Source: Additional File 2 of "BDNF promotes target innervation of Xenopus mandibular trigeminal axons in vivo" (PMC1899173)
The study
The authors ask what the neurotrophin BDNF does while the mandibular trigeminal nerve grows to its target, the cement gland, in Xenopus embryos. They block translation of BDNF with an antisense morpholino, and also do tissue grafts, nerve staining and behaviour tests.

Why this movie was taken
It is one of a set of behaviour movies comparing uninjected, control morpholino, BDNF morpholino and NT3 morpholino embryos. This one shows X. tropicalis embryos at stage 32 injected with the control morpholino (a Sprouty2 morpholino sequence with four mismatched bases; X. tropicalis received 5-8 ng of morpholino at the one-cell stage). Many embryos, seen as small dark elongated bodies, lie in a round dish with yellowish lighting and bright reflections. It is a single ordinary-light view with no fluorescent marker. The paper describes testing the response by lightly touching or probing embryos with an object such as forceps. No clock or scale bar is visible in the two frames seen, and frame rate is not stated. The grey strip and black areas at the right and bottom are not part of the scene.

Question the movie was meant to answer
How, if at all, do control-injected embryos respond to touch?

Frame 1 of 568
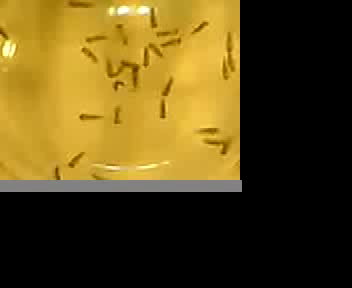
These are tailbud-stage *X. tropicalis* embryos, each already equipped with a simple touch-to-movement circuit. In *Xenopus* embryos, Rohon-Beard neurons in the spinal cord send free endings into the trunk skin, and trigeminal neurons do the same for the head. When skin is touched, they excite hindbrain and spinal interneurons, which drive motor neurons and the segmented trunk muscle. Around this age the output matures from a single bend away from the touch into swimming, with left and right sides contracting in alternation. The mandibular trigeminal branch also innervates the cement gland, whose input is known to stop swimming through inhibitory hindbrain neurons.

The test is whether touch still engages this circuit after injection of the mismatched control morpholino. That morpholino should leave BDNF translation intact, so these embryos set the baseline for BDNF knockdown and show whether injection alone harms the response.

For now the embryos are probably at rest: about two dozen lie scattered, most with straight trunks, some showing a blunt head and tapering tail, and no probe is visible. One near the centre looks sharply bent, which could be an active flexion, a fixed curvature or two overlapping bodies. A single frame cannot separate these, or establish stillness.

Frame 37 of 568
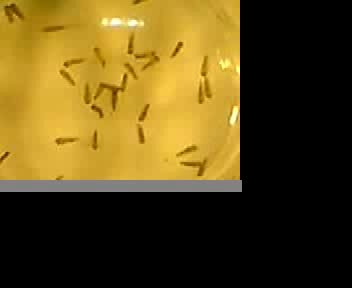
The sharply bent embryo near the centre is actively flexing, which settles the earlier ambiguity: it goes from a hook to a tight C, a shallow arch, a U and then a loose bend, turning as it does so but staying beside the same neighbours. A fixed curvature or skin cilia could turn an embryo but not repeatedly change its bend, so its trunk muscle must be contracting. It is turning on the spot without making headway. Whether the two sides alternate is unclear, because its head cannot be told from its tail.

A second embryo, toward the dish edge, also appears strongly curved and then straighter, farther from its nearest neighbour, probably after a short swim. No probe is visible, so these movements could be spontaneous or set off by earlier contact or movement of the dish.

Most other embryos stay straight. They shift together as the view or dish moves, and the few small rotations are probably passive drift. Control-injected embryos can therefore move, but touch responsiveness is still untested.

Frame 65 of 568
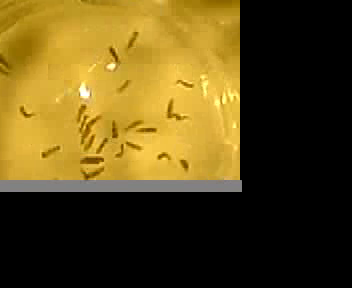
One control embryo now swims: it enters from the dish edge, passes below two resting neighbours and leaves past another, covering roughly two body lengths in 16 frames while those neighbours stay put. Its body is an arch, then a U bent the other way, then wavy, hooked and C-shaped. Reversal with little turning of the long axis fits left and right trunk muscle contracting in turn. The central embryo keeps coiling through C and U shapes on the spot.

Activity then spreads locally before the group moves. A straight neighbour beside the coiler appears to curl up and hook, while embryos farther away, including three toward the edge, keep their arrangement. The coiler's own contact, an unseen probe or a first jet of water could have done this; the dish or view also shifts, so vibration is possible. Soon almost all are displaced and surface glints shift, suggesting moving water. Much of that travel is probably passive, but several previously straight embryos now appear arched, hooked or kinked.

Flow or collisions could have excited Rohon-Beard or trigeminal endings and recruited the motor circuit. No probe is identifiable, so this supports mechanical responsiveness without showing a response to a defined touch.

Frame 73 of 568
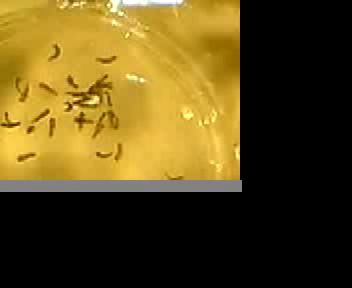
Swirling water now appears to carry nearly the whole group, while individual control embryos keep bending. The scattered animals first rearrange into a loose curved band, then are heaped near the middle of the dish, several crossing or lying on one another. Because the dish also shifts and neighbours travel together, most of this is probably passive: in a swirled dish, flow along the bottom sweeps sinking bodies inward. Gathering should therefore not be read as directed swimming.

Active contraction shows better in body shape. A lone embryo ahead of the group, if followed correctly, goes from arched to nearly straight, then curved the opposite way, and others form hooks, C's and arcs. Reversal would fit left and right trunk muscle contracting in turn, although a half-turn in the current could mimic it.

Flow and body contacts probably stimulate the animals; *Xenopus* tadpoles seem to react to water currents from about stage 31/32 (PMC8794055). Spontaneous flexing remains possible. A bright glint lies across the heap, so the water surface is probably deformed there, but no probe touch is visible. The last two frames are one repeated picture, so the apparent stillness at the end says nothing about movement.

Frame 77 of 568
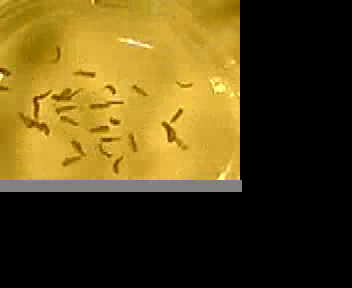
The control embryos are still being carried mainly by moving water. The central heap breaks up, regathers nearer the dish edge, then spreads out again. Many embryos come to lie nearly parallel along one diagonal, then turn closer to a second shared direction. Such common alignment is what flow does to elongated bodies; independent swimmers would more likely head in different directions.

Many embryos stay straight while carried, so their trunk muscle is either relaxed or bending too little or too fast to be caught here. Others appear as hooks, C's and shallow arcs, probably active flexions, but they move too far between frames to follow one animal's bend.

A few travel in touching clumps. Sticky cement gland mucus could hold them together, though simple overlap is as likely. Contact and flow may be stimulating skin sensory endings, but with no probe visible a touch response remains untested.

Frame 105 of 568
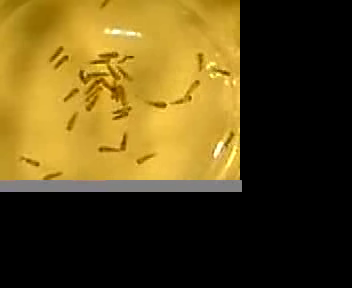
Most control embryos have now come to rest, so active swimming can be told from drift. The current is still rearranging the group early on. It then fades, leaving a central heap whose outline barely changes apart from a small shared shift. Hooks and C's were common while the water moved and are now few, which suggests those bends were muscle contractions that have since relaxed rather than fixed curvature.

Against this still background, several embryos keep swimming. One arches among a small resting group beside the heap, straightens and is still heading toward the dish edge at the end. A second crosses open water to the edge as an arch, a wavy line and then a U bent the other way, a reversal that fits left and right trunk muscle contracting in turn. A third, curved, reaches the dish edge earlier. Another curls and uncurls at the heap's margin and works free. Neighbours stay put, so the current cannot explain these.

Swimming that continues as the water stills suggests that the disturbance started bouts which outlast it. Quiet embryos may have ended a bout when their heads met others, since head pressure is known to inhibit swimming (PMC8699619). This remains a guess, and no probe is visible.

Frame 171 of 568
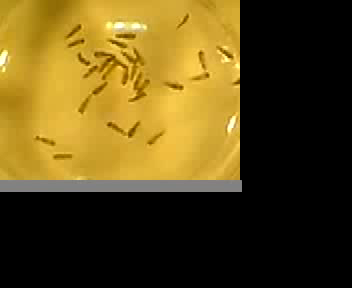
Two motor behaviours stand out among mostly resting control embryos: swimming and coiling on the spot. Two swimmers meet near the far edge. One, sharply arched, leaves past the edge; the other, nearly straight, turns back, swims into the heap and is lost among its members, none of which clearly flexes. Later an arched embryo emerges from the heap's other side and makes a long swim: it rounds two resting pairs, arches against one animal and leaves toward the far edge, about seven body lengths in some 30 frames. Neighbours hold position throughout, so this travel needs its own trunk contractions.

By contrast, one embryo beside the heap goes through hooks, C's and arches yet never leaves. Its muscle contracts repeatedly, but the bends produce no thrust, probably because they are too slow or poorly coordinated along the body, as in the immature coiling known from younger embryos.

The resting embryo that the swimmer arches against afterwards lies slightly turned but does not visibly bend or swim away. Incidental contact therefore does not always recruit the circuit. The heap loosens slowly, probably through residual current or beating skin cilia. No probe is visible.

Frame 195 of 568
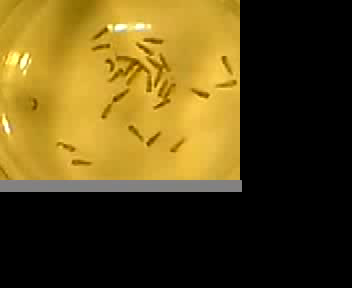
The embryo beside the heap continues its contraction bout, and its bends now look better coordinated than simple coiling. Its body opens first toward one side of the dish, then the other, passing through a U, hook, arch and near-closed ring, then briefly a kinked, S-like form before hooking again. An S needs opposite sides to be contracted at different levels of the trunk, so the motor circuit probably has some head-to-tail delay. That weakens my earlier comparison with immature coiling, although turning or twisting could mimic part of it. It still makes no headway.

A second embryo goes from straight to kinked and leaves at the far edge, while its neighbours hold formation: another probable swim. A strongly curved embryo later appears on the opposite side, perhaps a different animal, and partly because the view shifts.

The coiling embryo reaches the heap, yet its neighbours show no clear flexion, so light incidental contact again fails to trigger obvious movement. No probe is visible.

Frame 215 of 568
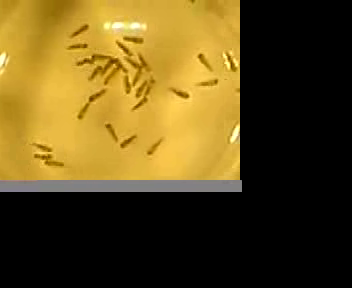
A control-injected embryo can now be followed through an entire active crossing, the strongest evidence so far that trunk muscle bending propels these animals. The curved embryo near the dish edge travels about three body lengths to a resting pair whose spacing barely changes, so neither the shifting view nor the current explains it. On the way its C opens first to one side, passes through a kinked form, then becomes a hook opening to the other. This suggests left and right contractions in turn, though the sampling misses most of the cycle.

It meets the pair while still kinked and ends between them, straighter but slightly wavy. Contact may have slowed it, perhaps through cement gland input, but whether it has stopped is unclear. The resting pair shows no flexion, so incidental contact again fails to trigger obvious movement.

Beside the heap, the coiling embryo reverses its curvature again and opens out without leaving. Reversed bending alone therefore does not give thrust; timing and strength along the trunk probably matter. No probe is visible.

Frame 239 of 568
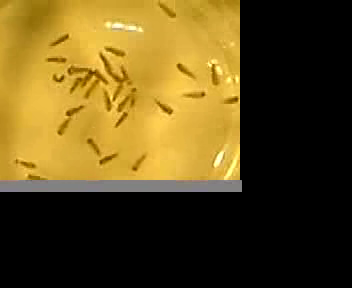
The swimmer that reached the resting pair does not stop there. It slides out from between them, crosses about three body lengths of open water in a nearly straight to shallow bend, and leaves past the edge of the view. The pair hold their spacing, so its own trunk muscle must be supplying the thrust. This weakens my suggestion that contact slowed it through the cement gland: any stop was brief, and neither embryo it slid past visibly flexes.

Beside the heap, the coiling embryo passes through an arc, U, compact kink, hook and arch, then curls again, turning without travelling. Its bends are much deeper than the swimmer's. In *Xenopus* tadpoles, strong slow bending, or struggling, is a motor pattern distinct from swimming and is evoked by sustained contact such as gripping. A struggling-like rhythm or faulty coordination could explain this animal, but nothing is seen holding it.

The other embryos remain at rest; their late common displacement is a shift of view or dish. No probe is identifiable.

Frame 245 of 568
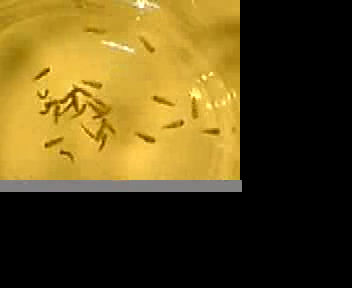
Activity now spreads among the control embryos in and beside the heap. Of the paired embryos below it, one kinks and leaves its partner; a deep hook then appears on the partner's other side and meets the heap, probably the same animal swimming in. Farther from the heap, another curls against its neighbour, straightens, then arches again while travelling just over a body length. Several heap members also become hooked or arched. Embryos across the dish keep their spacing, so a current cannot easily account for this; local trunk contraction can.

The near-simultaneous onset suggests a shared trigger. It coincides with a small shift of view or dish, so vibration could have excited skin sensory endings, and collisions within the heap may then have recruited others. This weakens the idea that incidental contact is usually ineffective, although spontaneous bouts cannot be excluded.

The coiling embryo opens to an arch and curls again. Its straight neighbour turns, and two strongly bent bodies then lie there, so that neighbour has probably begun flexing too. No probe is identifiable.

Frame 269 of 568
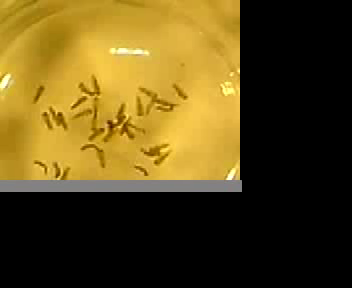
A second swirl of the water now sweeps up nearly all the control embryos, including those across the dish that had kept their spacing. The heap is swept toward the dish edge, breaks into clusters and spreads through the middle, while surface glints streak and break up, so most of this travel is passive. The small shift I noted just before was perhaps the start of this disturbance, which would strengthen vibration or flow as the trigger for the earlier burst of flexing.

Trunk muscle is also active: hooks, U shapes and kinks appear among straight bodies during the stirring, although individuals cannot be followed through it. As the flow weakens, a side-by-side group keeps its arrangement and only turns slightly. Several embryos nearer the edge are still arched, so some contraction probably outlasts the strongest flow, as expected if a brief skin stimulus starts a self-sustaining motor bout. One broad arch could be two bodies end to end. Many embryos remain straight, and no probe can be identified.

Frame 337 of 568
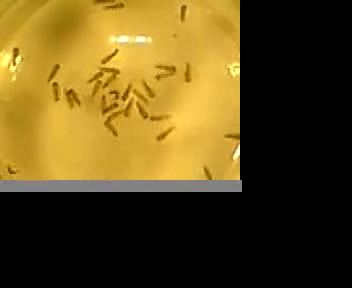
Several control embryos now swim out of the disturbed group, and most then fall quiet, as expected of a brief stimulus that starts a self-limiting motor bout. As the flow fades, most resting neighbours keep their arrangement apart from a shared shift of view, but the arched embryos nearest the edge are gone. The broad arch was therefore probably two bodies: its curved part disappears while a straight embryo stays. Hooks, arches and an S-shaped body then appear in open water around the group; the S suggests that contraction is offset along the trunk.

These bent forms soon dwindle. One arched embryo near the far edge is apparently the one that later lies straight there, and others rest straight at the periphery. The dish wall may have helped stop them through the cement gland, but spontaneous bout ending would look the same.

Within the group, one embryo keeps contracting through V, C, kinked and hooked shapes on the spot, probably the earlier coiler. Neighbours drift and turn slowly without bending. A small hook near the edge shows activity has not entirely ceased. No probe is visible.

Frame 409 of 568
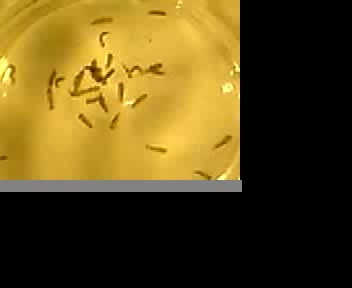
A single control embryo, apparently the same animal throughout, now makes a sustained swim. It leaves its partner at the far edge, curves through open water, passes the pair beside the main group and pushes in among the group's members near the coiling embryo, covering about five body lengths in roughly 40 frames. Resting neighbours keep their arrangement, so trunk muscle must supply the thrust. Its body looks almost straight for most of the way, as expected of fast, shallow swimming bends missed between frames. It then stays put among its neighbours, which fits head contact ending the bout through the cement gland, though a bout can also end by itself. The pair it passes shows no clear flexion.

The coiler keeps bending deeply without leaving. A far-edge embryo first turns while straight, perhaps by skin cilia, then bends sharply and turns wavy, so its trunk muscle has switched on. Its outline also narrows: resting tadpoles lie on one side and roll upright when they swim (PMC8699619), which could explain this.

At the end the whole group is suddenly rearranged and surface glints change, suggesting a third disturbance of the water. Hooks and arches appear in several places at once, consistent with renewed mechanical recruitment of the motor circuit, but no probe is identifiable.

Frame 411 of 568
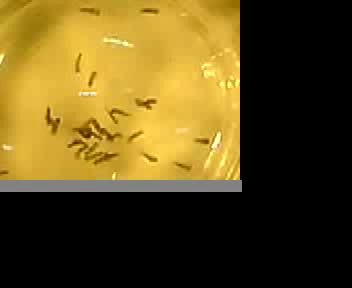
The third disturbance now carries most control embryos in bulk, confirming that the rearrangement at the end of the last interval was moving water. The body of the group is swept about three body lengths toward the near side of the dish and packed into a heap, while the two at the far edge shift much less, so a change of view alone cannot explain it. The whole displacement falls between two successive frames, after one that looks simply repeated, so its speed, and the order of flow and bending, cannot be read.

Some trunk muscle is probably contracting too. An isolated embryo beside the heap is arched, and hooks and kinks appear within the heap, though overlapping bodies could mimic some. Two embryos left behind in open water are nearly straight, so any motor recruitment remains uneven. Flow and collisions could both be exciting skin sensory endings, but no probe is identifiable.

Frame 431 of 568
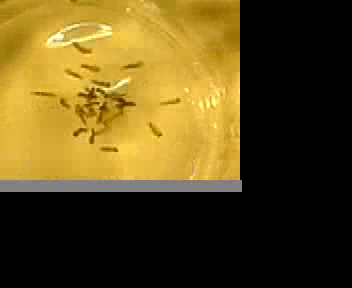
The control embryos stay at the mercy of moving water through this interval. The heap opens out, regathers farther across the dish, then divides into groups and strings before packing into a central heap again. This fast gather-and-scatter resembles the earlier swirls, and embryos at the margins are swept along too, so the final clustering is not evidence of directed swimming. By the end, the heap and several outlying embryos move in a broadly similar direction, partly because the dish or view shifts.

Trunk muscle probably contracts in some animals meanwhile: an arch appears in open water, then a hook at the end of a string, and a short bent body remains beside the final heap. Many outliers are nearly straight, so flow and collisions again fail to produce uniform, lasting flexion, although brief swimming bends could be missed.

A faint diagonal streak now borders the heap beside an altered surface glint. It might be a probe or its shadow, but a blurred embryo or ripple is equally possible, so contact with a tool cannot be claimed.

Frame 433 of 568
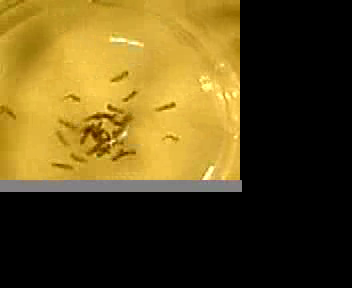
The control embryos are still being moved mainly by local flow, but trunk contraction now shows clearly in one animal outside it. The heap is carried just over one body length toward the near side of the dish and tightens, its bodies lying in arcs around a common centre, as a small swirl would produce.

On the calmer side of the dish, one embryo goes from nearly straight to slightly wavy to clearly arched, shifting less than a body length, while its nearest neighbour stays straight. Trunk muscle contracting more on one side best explains this. Beside the heap, a hooked embryo is replaced almost in place by a straight one, probably the same animal relaxing. Other arched bodies lie in open water, so recruitment remains uneven.

The bright streak beside the heap is replaced by smaller glints lying over the heap itself, which suggests that the water surface is still being deformed at that spot. A thin or transparent tool, a jet of water or the swirl alone could do this. No tool outline can be seen, so touch is neither shown nor excluded.

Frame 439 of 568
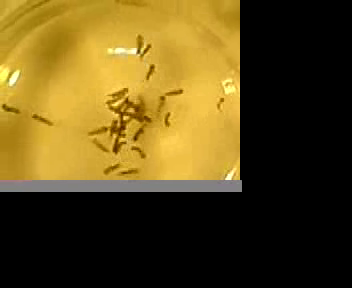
The clearest muscle-driven movement is in the arched embryo on the calmer side of the dish, which now swims off toward the edge. Its arch straightens, becomes a hook opening the other way, straightens again, then curves once more as it travels about two body lengths. Its straight neighbour shifts far less, so trunk contraction must supply most of the thrust. Because the body's long axis barely turns during the reversal, left and right muscles probably contracted in turn.

Residual circulation explains most of the rest. The tight ring of bodies loosens and opens a gap, while embryos on both sides of the heap rotate steadily in the same sense, as a fading swirl would turn passive bodies. One curved embryo separates from the heap and may be flexing itself free. The arched embryo on the opposite side apparently straightens, so muscle recruitment is still uneven. No probe contact is visible, and flow or an unseen touch could have started this swim.

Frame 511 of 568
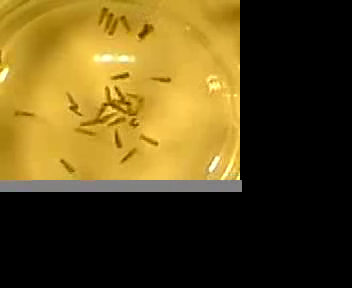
With the swirl spent, several control embryos swim on under their own power before most settle. The embryo that left the calmer side follows the dish edge and stops beside two animals at the far edge. A second swimmer joins the same row, and a third, after a C and a wavy form, settles just short of it. Stopping on arrival fits head contact ending a bout through the cement gland, though other causes are possible. Two more cross in open water, separate and leave. The heap then changes only slowly.

Another swimmer ends its bout differently: it enters from the dish edge, curves, then straightens and stays put in open water, with no wall or neighbour visible at its head. Swimming is known to end spontaneously too (PMC8699619), so its motor circuit may have shut down by itself; an unseen mucus strand could also hold it.

Later an embryo leaves its neighbour beside the heap and can be followed along the edge for about ten body lengths. It brushes the far-edge row without evoking visible flexion and ends against the resting embryo next to it. At the heap's margin an embryo, probably the persistent coiler, keeps flexing from hook to U, kink and ring without travelling. No probe is identifiable.

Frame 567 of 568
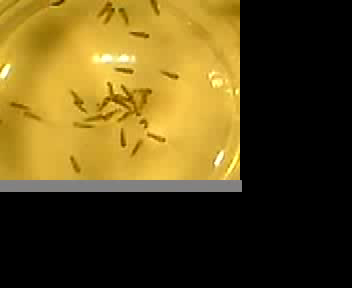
With no visible new stirring, contact between control embryos is now followed by swimming, the closest this movie comes to a touch response. A swimmer leaves its resting partner at the far edge and pushes into the end of the neighbouring row. About five frames later two bent bodies come out and the row, until then motionless, is one animal short, so a row member has very probably been recruited. One of the two meets the former partner; within a few frames that animal kinks, hooks and swims off, and the other settles straight. Excitation through skin endings fits both, though spontaneous starts could coincide.

The other body from the row swims down past the heap with hooked and wavy bends, crosses a resting embryo below it and reaches the heap. The crossed animal neither bends nor leaves, so contact still fails at times. Another swimmer stops beside a straight embryo near the dish edge, and one that had rested near the far edge bends and moves off again. The coiler cycles through ring, arch, zigzag and hook without travelling.

Injected controls can thus start, sustain and end swimming, so injection has not abolished motor output. No probe touch was seen, and any role for BDNF needs the matched knockdown movie.

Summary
*Xenopus* embryos of this age turn touch into movement: skin endings of Rohon-Beard and trigeminal neurons excite hindbrain and spinal interneurons, which drive left and right trunk muscle alternately. Cement gland input through the mandibular trigeminal nerve can stop swimming.

Control-injected embryos begin mostly at rest, with one coiling on the spot and a second swimming near the dish edge (frames 1-54). Moving water sweeps the group about in three episodes, around frames 57-90, 245-270 and 407-440. Most of that travel is passive, but hooks, arches and C shapes also appear. As each current fades, individuals swim past stationary neighbours, so their own muscle supplies the thrust: at least three toward the dish edge (86-105), several after the second episode (272-310), and three that gather at the far edge after the third (439-465). Curvature reverses in some, suggesting alternating contractions. Bouts then dwindle over about 40-60 frames, although single long swims occur later (143-175, 340-382, 461-511). Probably one animal coils repeatedly without travelling. Late on, collisions between embryos are followed by new swimming (517-535), and by the end most embryos are again straight and quiet.

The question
The movie answers this in large part, but not with a defined touch. Control-injected embryos respond to mechanical disturbance by flexing and swimming. After the first episode, the share of embryo outline that changes over eight frames falls gradually, from about two thirds (frame 81) to 3% (frame 129). In the companion BDNF-knockdown movie, embryos are carried by moving water too, but show 0.5% change or less in the first full eight-frame step after the flow stops, so passive transport alone leaves no such tail. The uninjected movie has a gradual tail like this one. Stirring was not matched between movies, so these comparisons are not dose-controlled. Some flexing starts locally before the bulk flow (54-58, 239-245), and near the end a row member, then a former partner, swim off within a few frames of being met by another embryo (517-535). No probe is identifiable; glints over the heap during stirring (73, 246, 431-433) show only a deformed water surface. I cannot measure a delay, because no clock is given and about one frame in six is a repeat. Spontaneous bouts may also occur, and incidental contact often produced no visible flexion. The contrast with the knockdown fits a need for BDNF in the response, but cannot say whether sensory, central or motor elements fail.

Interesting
1. Probably one embryo coils deeply and repeatedly without travelling (1-65, 105-409, 439-567). It could have a struggling-like rhythm, poor head-to-tail coordination or an injection defect. The behaviour is clear; identity and cause are uncertain. Test with high-speed filming of isolated embryos, motor nerve recordings and uninjected siblings.

2. Bouts end in two settings: three swimmers stop on or near reaching a far-edge group (451-465), while another straightens and stays in open water with no visible wall or neighbour at its head (475-511). Both head-contact stopping and spontaneous termination are known in *Xenopus* tadpoles (PMC8699619). Confidence is moderate, since an unseen mucus strand could hold the second. Test by comparing bout lengths after cement gland removal or mandibular nerve section, with mucus made visible.

3. Contact between embryos sometimes precedes swimming (517-535), yet often evokes nothing visible (123-130, 159-163, 491-501, 558-562). Contact may be near threshold, or responsiveness may vary by skin region, force or recent activity. Confidence is moderate for the successes and low to moderate for the failures, because brief bends could be missed. Test with calibrated touches to head and trunk, and controlled flow or vibration.

